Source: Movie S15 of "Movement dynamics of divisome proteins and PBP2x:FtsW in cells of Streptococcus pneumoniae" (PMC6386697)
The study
The authors tag cell division and peptidoglycan (cell wall) synthesis proteins in the ovoid bacterium Streptococcus pneumoniae and film them in living cells by TIRF microscopy, which illuminates only a 100-150 nm slice.

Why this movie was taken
It is one of a series surveying several wall synthesis proteins. Here the protein is bPBP2x, a transpeptidase of septal wall synthesis, fused to HaloTag (strain IU13910, unencapsulated D39 background, no drug treatment). Cells were labelled with a relatively high dose (0.5 µM, 15 min) of the fluorescent ligand JF549 and washed, so many molecules are seen at once. Single panel, greyscale; bright signal is labelled bPBP2x. Cell outlines are not drawn in the frames shown. One frame per second, with a printed clock from 0 to 180 s. A white scale bar is drawn; its length is not printed (probably 1 µm, unsure).

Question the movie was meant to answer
Where is bPBP2x in the cells, and does it move, and how, over three minutes?

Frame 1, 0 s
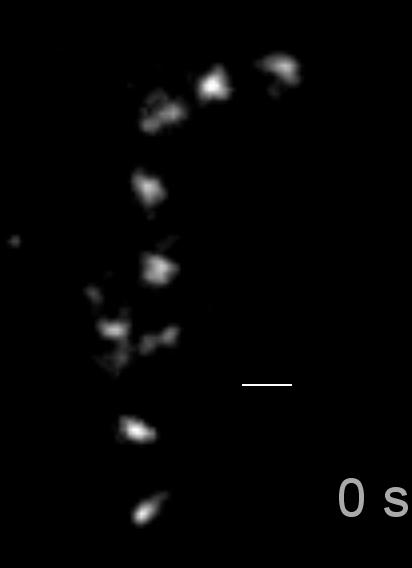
These pneumococci are building septal wall at discrete sites, and bPBP2x is concentrated there rather than spread evenly over the cell surface. bPBP2x is a membrane-anchored transpeptidase: its extracellular domain crosslinks new peptidoglycan strands, which its partner FtsW, a glycosyltransferase, polymerises from lipid II. In this ovoid species, other work places both at midcell, where an FtsZ ring organises division and septal synthesis closes the wall inward while peripheral synthesis lengthens the cell.

Here compact HaloTag-bPBP2x patches recur along a curving row, about 1.4-1.8 µm apart if the bar is 1 µm. That fits a chain of cells with a main division zone each, though no outlines confirm it. One cell of a side-by-side pair also has fainter spots on both sides of its zone, along the row. The display clips faint signal to black in this frame, so the dark gaps do not show that lateral membrane lacks enzyme. TIRF sees only the ring segment near the coverslip, so whole rings are not expected, and brightness partly reflects septum height.

Dense labelling merges many molecules, so one frame cannot show motion. The movie asks whether enzyme shifts within these zones. Elsewhere in this study's subject, the question is whether PBP2x:FtsW movement follows wall synthesis itself or FtsZ treadmilling.

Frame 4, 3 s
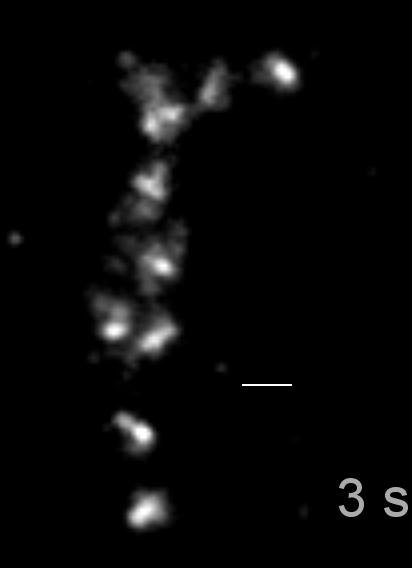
Over three seconds the division zones hold their positions while bPBP2x is redistributed in and around them, which suggests septal enzyme exchanging with a mobile membrane pool. Each bright zone stays in place along the row, but its internal pattern changes every second: the end zone of the curved arm condenses from a broad patch into a compact spot, while its neighbour, bright until 2 s, dims.

Fainter bPBP2x is now visible beyond several zones and partly bridges the middle of the row, probably unbound enzyme in the lateral membrane. It need not have just arrived: every site and the background brighten together as the display lifts from black, so this frame reveals enzyme that the first one hid. The opposite changes in neighbouring zones cannot be explained that way.

Directed septal movement is known from other work to run at about 20 nm/s for pneumococcal PBP2x (PMC12214887), so it would cover only about 60 nm here. These rapid rearrangements therefore cannot be read as wall-synthesis-driven motion.

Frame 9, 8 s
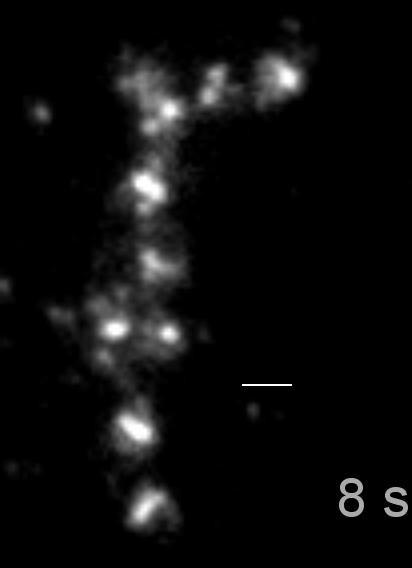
Across these five seconds bPBP2x keeps a lasting core at each division site while a looser population around it reshuffles from second to second. In several cells the core is a short bar crossing the row, often obliquely. The bars in the two cells at the far end of the straight row keep nearly the same place and tilt, as expected for a division-ring segment lying in the TIRF slice.

Retention differs between sites. In the side-by-side pair, one cell holds a compact focus throughout, while its neighbour's bPBP2x alternates between bar and diffuse patch before showing a focus at 8 s. The curved arm's end site also sharpens, spreads and brightens again, so its condensation by 3 s was a fluctuation, not a lasting change.

Faint bPBP2x between sites fits membrane diffusion with intermittent capture, probably by divisome partners, although dye flicker contributes. No core shows a sustained drift, but dense labelling could hide slow movement of individual enzymes.

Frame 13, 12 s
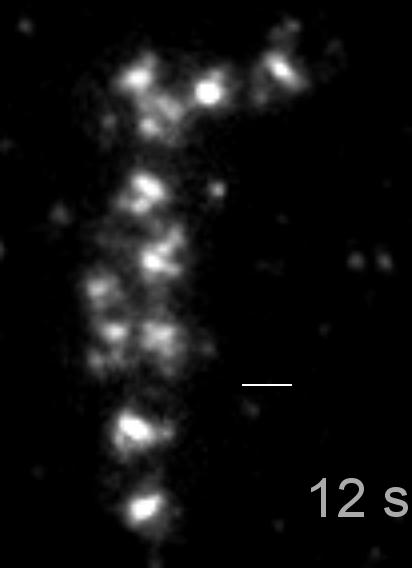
BPBP2x is building up at some division sites while loosening at others, so each septum's retained pool appears to change over seconds without the site itself moving. In the middle site of the curved arm, one of two nodes brightens over successive seconds into a dominant compact focus while staying almost in place. This gradual gain suggests local capture of enzyme from the mobile membrane pool, probably by divisome partners, although slight changes in septum height within the TIRF slice could contribute.

The arm's end site resolves from a lopsided patch into an oblique bar by 10-11 s, as if bound enzyme now marks more of its ring segment. In the side-by-side pair, one cell's focus spreads into a patch, and its steadier neighbour weakens by 12 s, so that retention is not permanent.

The established bars in the straight row keep their tilt and show no clear drift. Isolated spots away from the row are probably residual dye on the glass, not septal enzyme.

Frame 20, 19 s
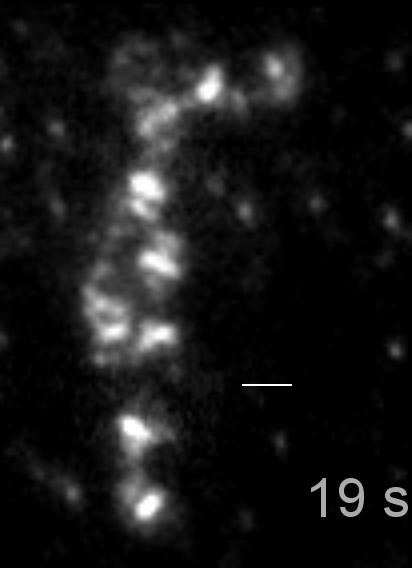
The division sites now differ more clearly in how long they hold bPBP2x, which fits exchange between a septum-bound pool and a mobile membrane pool. The arm's end site keeps its oblique bar until 14 s, then breaks into a patch by 16 s and holds only a weak focus and a diffuse halo at 19 s. So the bar seen at 12 s was not a lasting gain. The corner cell also loses its dense patch unevenly, leaving faint enzyme spread over a cell-sized area, probably unbound bPBP2x in the membrane.

In the side-by-side pair, the cell whose enzyme had spread regains a compact focus by 16 s, then keeps a focus or short bar, suggesting recapture, probably by divisome partners. Dye loss and blinking could contribute, and background also brightens near 19 s.

The two cells at the row's far end keep their bars nearly in place. The arm's middle focus alternates between spot, bar and paired nodes without sustained travel, so no directed movement is resolved.

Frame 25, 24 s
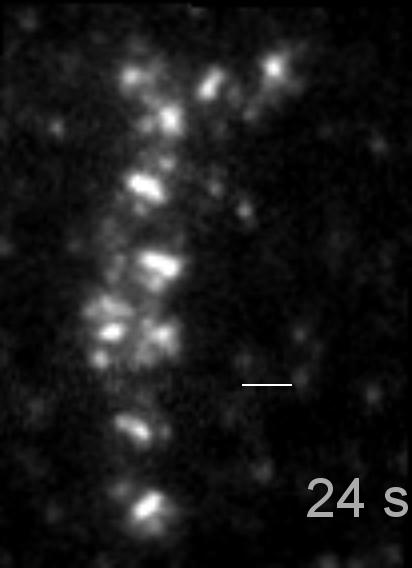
The division sites that had loosened by 19 s now recover focused bPBP2x, which supports a binding place that outlasts its enzyme load. The arm's end site regains a bright focus within one second and holds it through 24 s. The corner cell's spread enzyme gathers more slowly, forming a patch by 21 s and a modest focus by 23-24 s. Its neighbour in the row also goes from diffuse to focal, though the focus shifts between seconds. This is probably recapture from the membrane by divisome partners, with dye recovery or small focus changes possible.

The upper straight-row cell separates the two pools best: fainter bPBP2x swells on both sides of its bar at 21-22 s and mostly clears by 24 s, while the bar keeps its place and tilt. The next cell's bar dims, broadens, then returns in the same orientation, as if the underlying division ring persists. In the side-by-side pair, one cell's focus spreads again by 23 s. No sustained directed travel is resolved.

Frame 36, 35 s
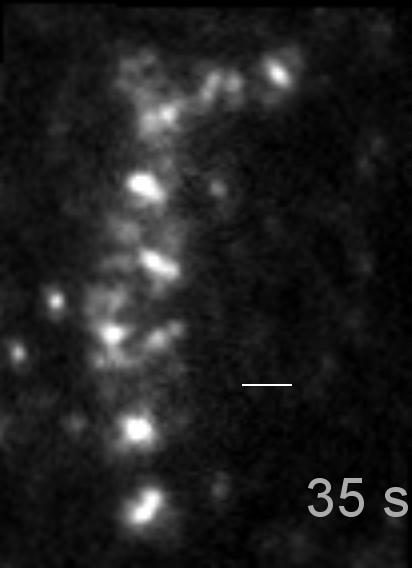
The septa hold position while differing in how evenly bPBP2x occupies them. The two upper straight-row cells keep bars of nearly constant tilt, and the steadier cell of the side-by-side pair keeps its focus. That cell also carries enzyme on both sides: a compact spot on the side toward the far-end cells persists to about 32 s, roughly 0.6 µm from the focus. A spot held in place that long suggests a second binding place, perhaps a future division site, rather than freely diffusing enzyme. The neighbour's enzyme goes from a diffuse patch to a faint oblique band, perhaps tracing more of its ring segment.

Of the two far-end cells, the last keeps its bar through a brief dimming at 33 s, but the other's bar becomes a compact focus from about 31 s and brightens by 35 s. The focus forms within the former bar, so local gain and loss explain it at least as well as travel.

The arm's middle site instead loosens over several seconds, from bar to weaker paired nodes, probably by release exceeding capture, although bleaching would look similar. The corner cell and its row neighbour still alternate between focal and diffuse. At tens of nanometres per second, directed movement could now span a few hundred nanometres, but dense labelling leaves none resolvable.

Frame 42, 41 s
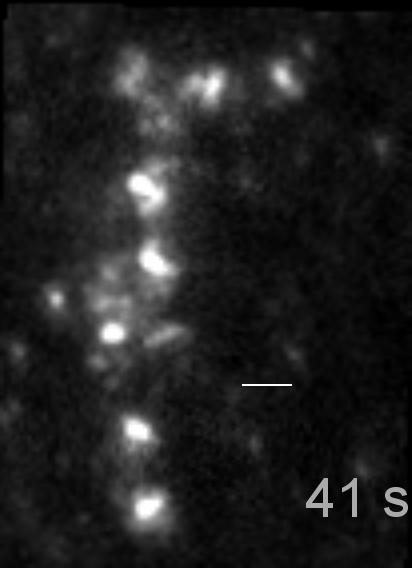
The bound bPBP2x pool is being reshaped on septa that stay in place, and the two far-end cells have swapped patterns. One's compact focus reopens within a second into a short oblique bar, while the last cell's bar weakens, becomes uneven and ends as a compact focus at 41 s. Each form therefore seems a passing occupancy of one ring segment, probably set by local capture and release.

The arm's middle site regains a bright oblique bar by 40 s, so bleaching alone does not explain its loosening by 35 s. In the side-by-side pair, the faint oblique band sharpens into a narrow bar with constant tilt for about five seconds, strengthening the ring-segment reading.

The upper straight-row cell's bar persists while flanking enzyme appears as a spot, then a side arm, at 37-38 s and separates by 39 s. This is too brief for wall-synthesis-driven motion and is probably membrane diffusion.

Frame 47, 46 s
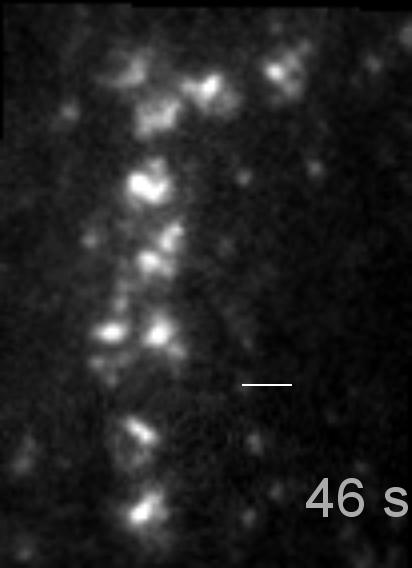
The cells keep a bound bPBP2x core at most septa, and the steadier cell of the side-by-side pair appears to hold enzyme at more than one place. Its focus stays put, slightly elongated by 46 s. The looser enzyme on both sides changes every second, yet over the last twenty seconds it has favoured two positions about 0.55-0.6 µm from the focus along the cell. Unbound enzyme probably contributes, and the cloud toward the straight row fills roughly a cell-sized area until 44 s, then thins to a few spots. But a free membrane pool alone should not favour fixed positions. In pneumococcus, new division rings form on both sides of a mature septum (PMC12214887), so these may be young rings receiving their first enzyme.

Its partner's narrow bar brightens unevenly, kinks, and condenses into a focus at 46 s, so its constant tilt did not mean constant occupancy. The second straight-row cell holds its bar through 45 s, then shows a focus plus a separate flanking patch, too sudden for synthesis-driven travel. The last far-end cell reopens from focus to oblique bar.

A spot beside the pair stays fixed, then vanishes between 44 and 45 s, as expected for stuck dye bleaching or detaching.

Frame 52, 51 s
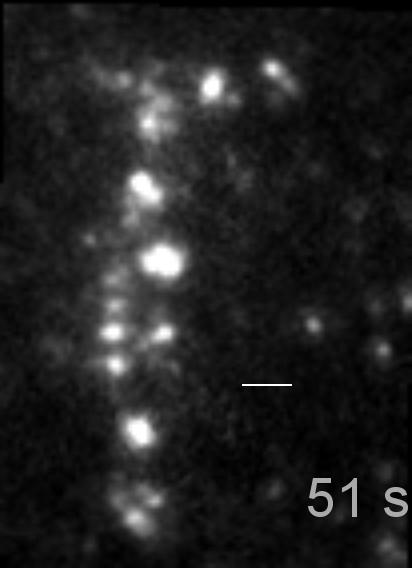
The septa keep drawing bPBP2x into focused pools while unbound enzyme passes nearby, and the arm's middle site shows the clearest sustained gathering. Its surrounding cloud thins, and from 48 s its former bar is a compact focus that holds to 51 s without shifting, probably by local capture.

The second straight-row cell regains its oblique bar at 47 s and keeps that tilt as the flanking enzyme disperses, so the focus and patch at 46 s were a passing disturbance on a persistent ring segment. At 50 s diffuse enzyme fills the membrane toward the upper cell. One second later this haze has cleared and the septum is abruptly much brighter and broader, which fits a burst of capture, though dye recovery is possible.

Release looks equally sudden in the last far-end cell, whose bar breaks into several patches at 51 s. The steadier cell of the pair keeps its focus fixed, and at 50-51 s its flanking enzyme lines up as spots on both sides along the row. One sits at the flank position favoured earlier, which again suggests additional division sites rather than only passing enzyme. No directed travel is resolved.

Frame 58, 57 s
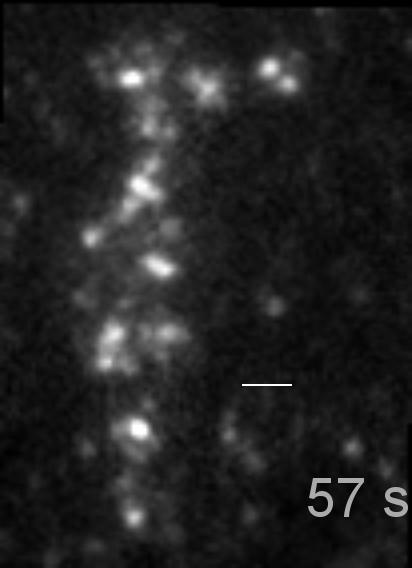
The septa shed and reload bPBP2x on different schedules, while their binding places outlast each load. In the second straight-row cell, the bright, broad load lasts through 53 s, breaks into weaker nodes with a flanking patch at 54 s, then returns from 55 s as a narrower bar with its old tilt. So the burst at 51 s was a temporary excess. The arm's middle site holds its focus to 56 s, about eight seconds in all, then loosens into a dimmer patch within one second, probably by release, though dye blinking or a small focus change could contribute.

The upper cell keeps its bar while side arms and spots regroup every second; by 57 s a trail crosses the septum roughly at right angles, fitting enzyme diffusing along the cell's membrane. The spot at its tip was already faintly present, so it need not have come from this septum.

The last far-end cell does not empty after its bar breaks: from 52 s it mostly shows one compact focus at one end of the former bar, about 0.2 µm from the old centre. Loss from the other end explains that as well as travel does. The steadier cell of the pair loses its clean focus by 57 s. No sustained directed travel is resolved.

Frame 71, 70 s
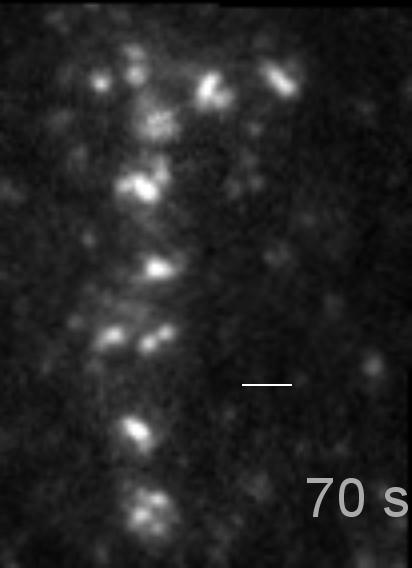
The division sites split further in how well they hold bPBP2x over these 13 seconds, while their binding places stay put. The arm's middle site reloads: its loose patch becomes a narrow bar by 59 s, dims at 61 s, then brightens again along much the same axis, ending as a bar with a side patch. The corner cell does the opposite, keeping a bright focus through 65 s, with a second node beside it at 60 and 63 s, then showing only a faint band and scattered spots. The last far-end cell also loosens, its focus giving way from 64 s to several small spots over a roughly cell-sized area, probably because release outpaces capture, though blinking or bleaching could contribute.

The upper straight-row cell holds its bar and tilt throughout, while flanking enzyme appears now on one side, now the other. Such switching suggests membrane diffusion around a bound core; a trail like that at 57 s is one passing configuration. In the side-by-side pair, both cells end with short oblique bars. No directed travel is resolved.

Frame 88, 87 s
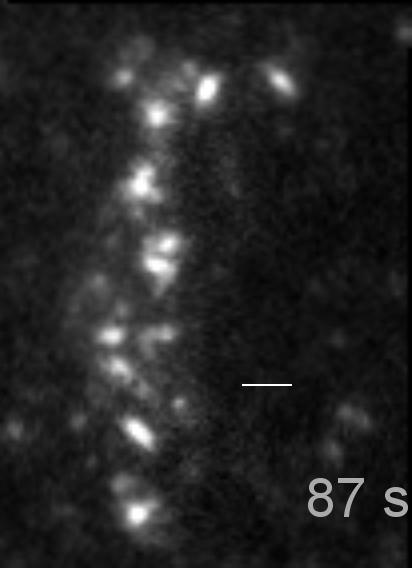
The last far-end cell reloads its septum: its scattered bPBP2x gathers into a faint oblique bar by 73 s, brightens through 78 s, then forms a compact focus that is still there at 87 s. Its loosening by 70 s was therefore not simply bleaching, and recapture, probably by divisome partners, explains the return. The cell beside the corner also goes from a diffuse patch to a bright focus, and the arm's end site rebuilds a steady bar.

The membrane between the side-by-side pair and the far-end cells, nearly dark at 70 s, carries changing bPBP2x spots from 73 s, probably a mobile pool. One cell of the pair brightens briefly, then shows two parallel bands at 84 s and a weak band at 87 s.

A compact spot between the second straight-row cell and the pair stays put for about seven seconds, 73-79 s, and is gone at 80 s, so not every stop is at a bright septum; stuck dye is possible. The arm's middle site keeps its place and tilt, so loads change without resolved travel.

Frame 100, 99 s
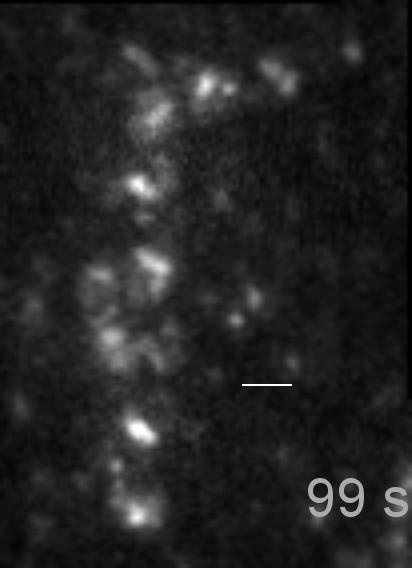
The arm's cells loosen their bPBP2x cores while several straight-row septa keep theirs, so retention still differs from cell to cell. The cell beside the corner keeps its focus to 89 s, shows a short oblique bar by 91-95 s, then loosens into a diffuse patch. The arm's end site spreads by 91-93 s and finishes as dim paired nodes. Both sites keep much of their total signal as the cores soften, so local spreading probably explains more than loss, with bleaching adding to it. The arm's middle bar holds to 97 s, then weakens, while a side spot stays beside it from 95 s.

The second straight-row cell loses one of its two bands by 89 s. The remaining oblique bar dims and recovers at the same tilt, fitting one lasting ring segment plus transient enzyme.

A faint trail joins the corner's neighbour and the upper straight-row cell at 89-93 s and thins by 95 s, probably mobile membrane enzyme. Both members of the pair end diffuse, and the one with the oblique band has faded more than its neighbours. The steadier one shows three bands at 90-93 s, its septum and one on each side. The nearer far-end bar stays bright. No directed travel is resolved.

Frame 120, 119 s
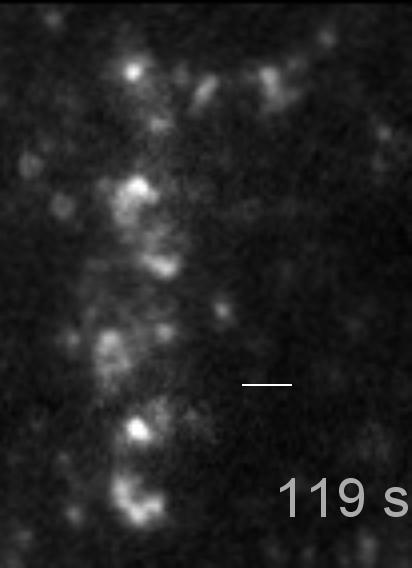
The septa stay in place while bPBP2x shifts between binding places, most clearly in the steadier cell of the side-by-side pair. At 106-108 s and 111 s a band about 0.6 µm along the cell from its septum becomes about as bright as the septum itself. Enzyme at such a fixed place fits a young equatorial ring beside a mature septum: other work finds that PBP2x relocates to daughter-cell equators late in the cycle (PMC12214887). Its partner in the pair has meanwhile lost its steady septal bar and fades more than the other sites, which shared bleaching does not explain.

The nearer far-end cell still retains enzyme best, alternating only between bar and focus. The second straight-row cell takes on a temporary excess, brightest at 106 s, then returns to a weaker bar at its old tilt. The corner's neighbour disperses by 113-115 s, reloads brightly at 116-117 s and is almost empty at 119 s.

The arm's middle site condenses into a focus at 112 s, fades at 113-114 s, shows a bar of nearly opposite tilt at 116 s, and has its usual tilt again at 119 s, so one frame's bar need not trace the ring. The upper straight-row cell shows two parallel bands around 112 s. In the last far-end cell, the focus at one end of the bar spreads toward the other end from 107 s, then forms a curved band; slow travel or reloading could do this.

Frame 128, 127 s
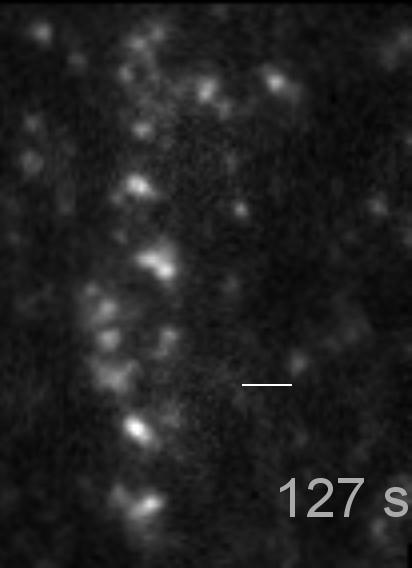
The septa keep their places while the enzyme around them turns over within seconds. The corner cell turns over fastest: its bPBP2x focus disperses between 119 and 120 s, gathers into a bright bar at 123 s, becomes an oblique band at 124 s and is scattered again by 126 s. That fits brief capture and release, though dye blinking could contribute.

The nearer far-end cell again retains best, its focus opening into a bar of steady tilt by 124 s. In the last cell the curved band is lost within a second, so it was not a stable ring outline. The brightest point then switches ends of the old bar axis: one end at 121 s, the other at 122-123 s, the first again from 124 s with a tail along the bar. Jumps of about 0.3 µm in a second are too fast for wall synthesis and fit reloading of one ring segment. The second straight-row cell's bar breaks into nodes at 124 s, then returns at its old tilt by 126 s.

The steadier cell of the pair repeatedly shows two or three spots along the row from 122 s, at its septum and at the flank positions where enzyme also sat earlier. This is the pattern expected of a dividing cell with new rings beside its septum, though no ring marker confirms it. No directed travel is resolved.

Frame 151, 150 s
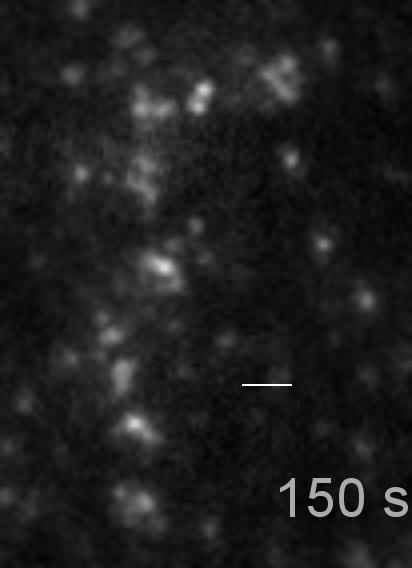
The septa stay put, but several change how tightly they hold bPBP2x. The upper straight-row cell, long among the steadiest, loses its bar: the enzyme is a loose cluster by 131 s, partly refocuses around 135 s and briefly later, then ends as faint nodes. Its total signal falls little more than that of other sites, so enzyme is probably leaving the bar for the surrounding membrane rather than leaving the cell.

The arm's middle site goes the other way. Its short bar becomes a compact focus by 138 s, brightens through 146 s, then resolves into two close nodes by 150 s, which fits local accumulation followed by redistribution within the site. The end site's focus instead broadens into several nodes. Because neighbouring cells change in opposite directions, a field-wide focus shift cannot explain everything.

The faded cell of the side-by-side pair flashes at 145 s: a bright bar lies lengthwise along the row and is gone one second later, a passing cluster or a dye burst rather than a rebuilt septum. Its partner keeps its septal focus and the flanking band beside it. The second straight-row and nearer far-end cells keep their cores, while the last cell's bar loosens into a cluster. Directed enzyme could travel several hundred nanometres in this time, but dense labelling still resolves none.

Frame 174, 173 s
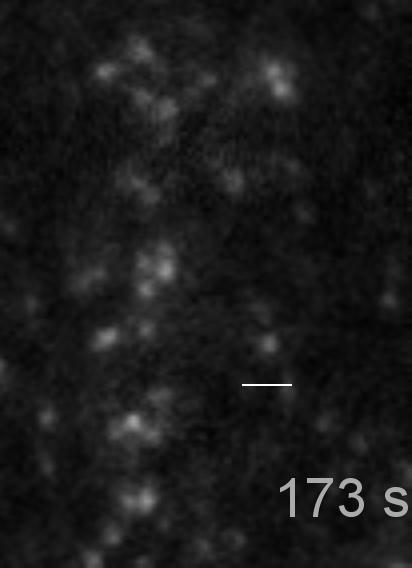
All the septa now carry much less visible bPBP2x, and some lose it abruptly on top of that shared decline. Signal summed over the sites has fallen to roughly a third of its level near 20 s, as expected for bleaching of dye that is not replaced. The arm's middle site drops faster: its two nodes merge into a bright focus by 154 s, pass through a dimmer oblique bar at 162 s and recover to a patch at 165 s, yet the site is nearly empty from 167 s and still is at 173 s. That step favours release or dye loss within a few seconds over gradual fading. The nearer far-end cell keeps its bright core through 164 s, then broadens and ends with a weak focus and side nodes.

The arm's end site instead scatters at 169 s and regathers into an oblique bar by 171-173 s, so recapture probably continues among the molecules still fluorescent. At 165 s a string of enzyme links the upper straight-row cell to the arm's middle site and breaks up by 169 s, probably mobile membrane molecules. The second straight-row cell's bar shifts tilt and ends as nodes, weakening its reading as one lasting ring segment. No directed travel is resolved.

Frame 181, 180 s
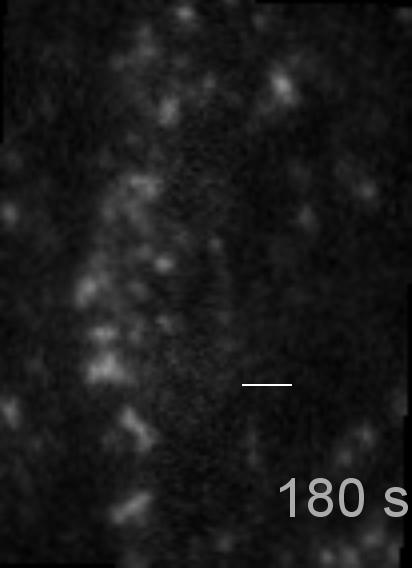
The far-end septa again gather bPBP2x, so the nearer cell's loss by 173 s was not permanent. Its enzyme alternates between patch and focus, then forms a short oblique bar by 179-180 s; the last cell's two-node patch becomes a clean bar of opposite tilt. The arm's end site also dims, brightens, scatters and regains a bar by 180 s. These are regatherings of a pool whose total signal stays near a third of its early level, so they show renewed focusing, probably on divisome partners, and not a recovery of the full load. Blinking could contribute.

The second straight-row cell gathers its nodes into an oblique bar at 175 s and a brighter patch at 176 s, but keeps only a small focus among scattered enzyme at 180 s. The upper cell's brief bar at 179 s also loosens. The arm's middle site holds only faint, shifting spots. The steadier cell of the side-by-side pair still has a band beside its septum, at 180 s brighter than the septum itself.

Over three minutes, bPBP2x thus returns to largely fixed division sites while its local load changes within seconds. Dense labelling leaves directed travel by individual enzymes unresolved, not excluded.

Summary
BPBP2x crosslinks new septal peptidoglycan made with its partner FtsW. In these pneumococci it appears as two populations: enzyme held at division sites and enzyme probably diffusing in the surrounding membrane. From 0 s it sits in patches about 1.4-1.8 µm apart along what appears to be a cell chain; faint enzyme between them becomes visible as the display lifts from black over the first 24 s. Several sites show short bars, as expected where TIRF cuts a division ring. Local patterns change within seconds. The second straight-row cell gains a bright excess at 51 s and loses it by 54 s; the last far-end cell scatters its enzyme at 64-70 s and refocuses by 87 s. One cell of the side-by-side pair carries bands on both sides of its septum for much of the movie, and at 105-120 s one is about as bright as the septum. Summed site signal falls to roughly a third from 20 to 180 s, mostly as bleaching would, while the arm's middle site empties abruptly between 165 and 169 s. Both far-end cells show bars again at 180 s.

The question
The movie answers this partly. Location is fairly clear: bPBP2x concentrates at discrete sites and returns to several of them through 180 s. That these are midcell septa is inferred, because no outlines are shown. Movement is clear in a limited sense: enzyme redistributes within a second or two, as at 50-51 s and 119-127 s, too fast for wall synthesis and consistent with diffusion plus capture. Blinking, focus and counting noise also make dim rings flicker, so a single-second change alone is not proof of exchange. Directed movement, about 20 nm/s for pneumococcal PBP2x in other work (PMC12214887), is not established. The last far-end cell's signal shifts about 0.3 µm along its bar between 105 and 130 s, a compatible mean speed, but its focus also jumps between ends. A travelling group nearly as bright as a septal core would have shown; single enzymes would not. So the movie gives no velocity and cannot separate synthesis from treadmilling as the driver.

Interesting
1. One cell of the pair probably has new division rings beside its septum. Bands recur about 0.55-0.6 µm away on both sides, one in most frames; that band is wider across the cell (about 0.75 µm) than the septal focus (about 0.5 µm), and other septa lack this pattern. In pneumococcus, FtsZ and EzrA form a three-ring pattern (PMC8687745) and PBP2x moves to daughter equators late in the cycle (PMC12214887). I am moderately confident. Co-imaging FtsZ or MapZ with outlines would test it.

2. The two far-end cells show opposite-tilted bars at 0, 24 and 180 s, despite intervening foci and scattered patterns. The division ring may preserve an orientation that bPBP2x reoccupies. I am moderately confident. Two-colour imaging with FtsZ or FtsW would test it.

3. Cells differ in retention beyond shared fading. The nearer far-end cell gains relative to the average site, while the pair's other cell falls to about half of it by 100-120 s. Septa may change capture capacity with division stage or substrate supply. My confidence is low to moderate, since tilt, height or dye loss could mimic this. Sparse labelling to measure dwell times, with a bleaching control, would test it; inhibiting wall synthesis would probe substrate dependence.

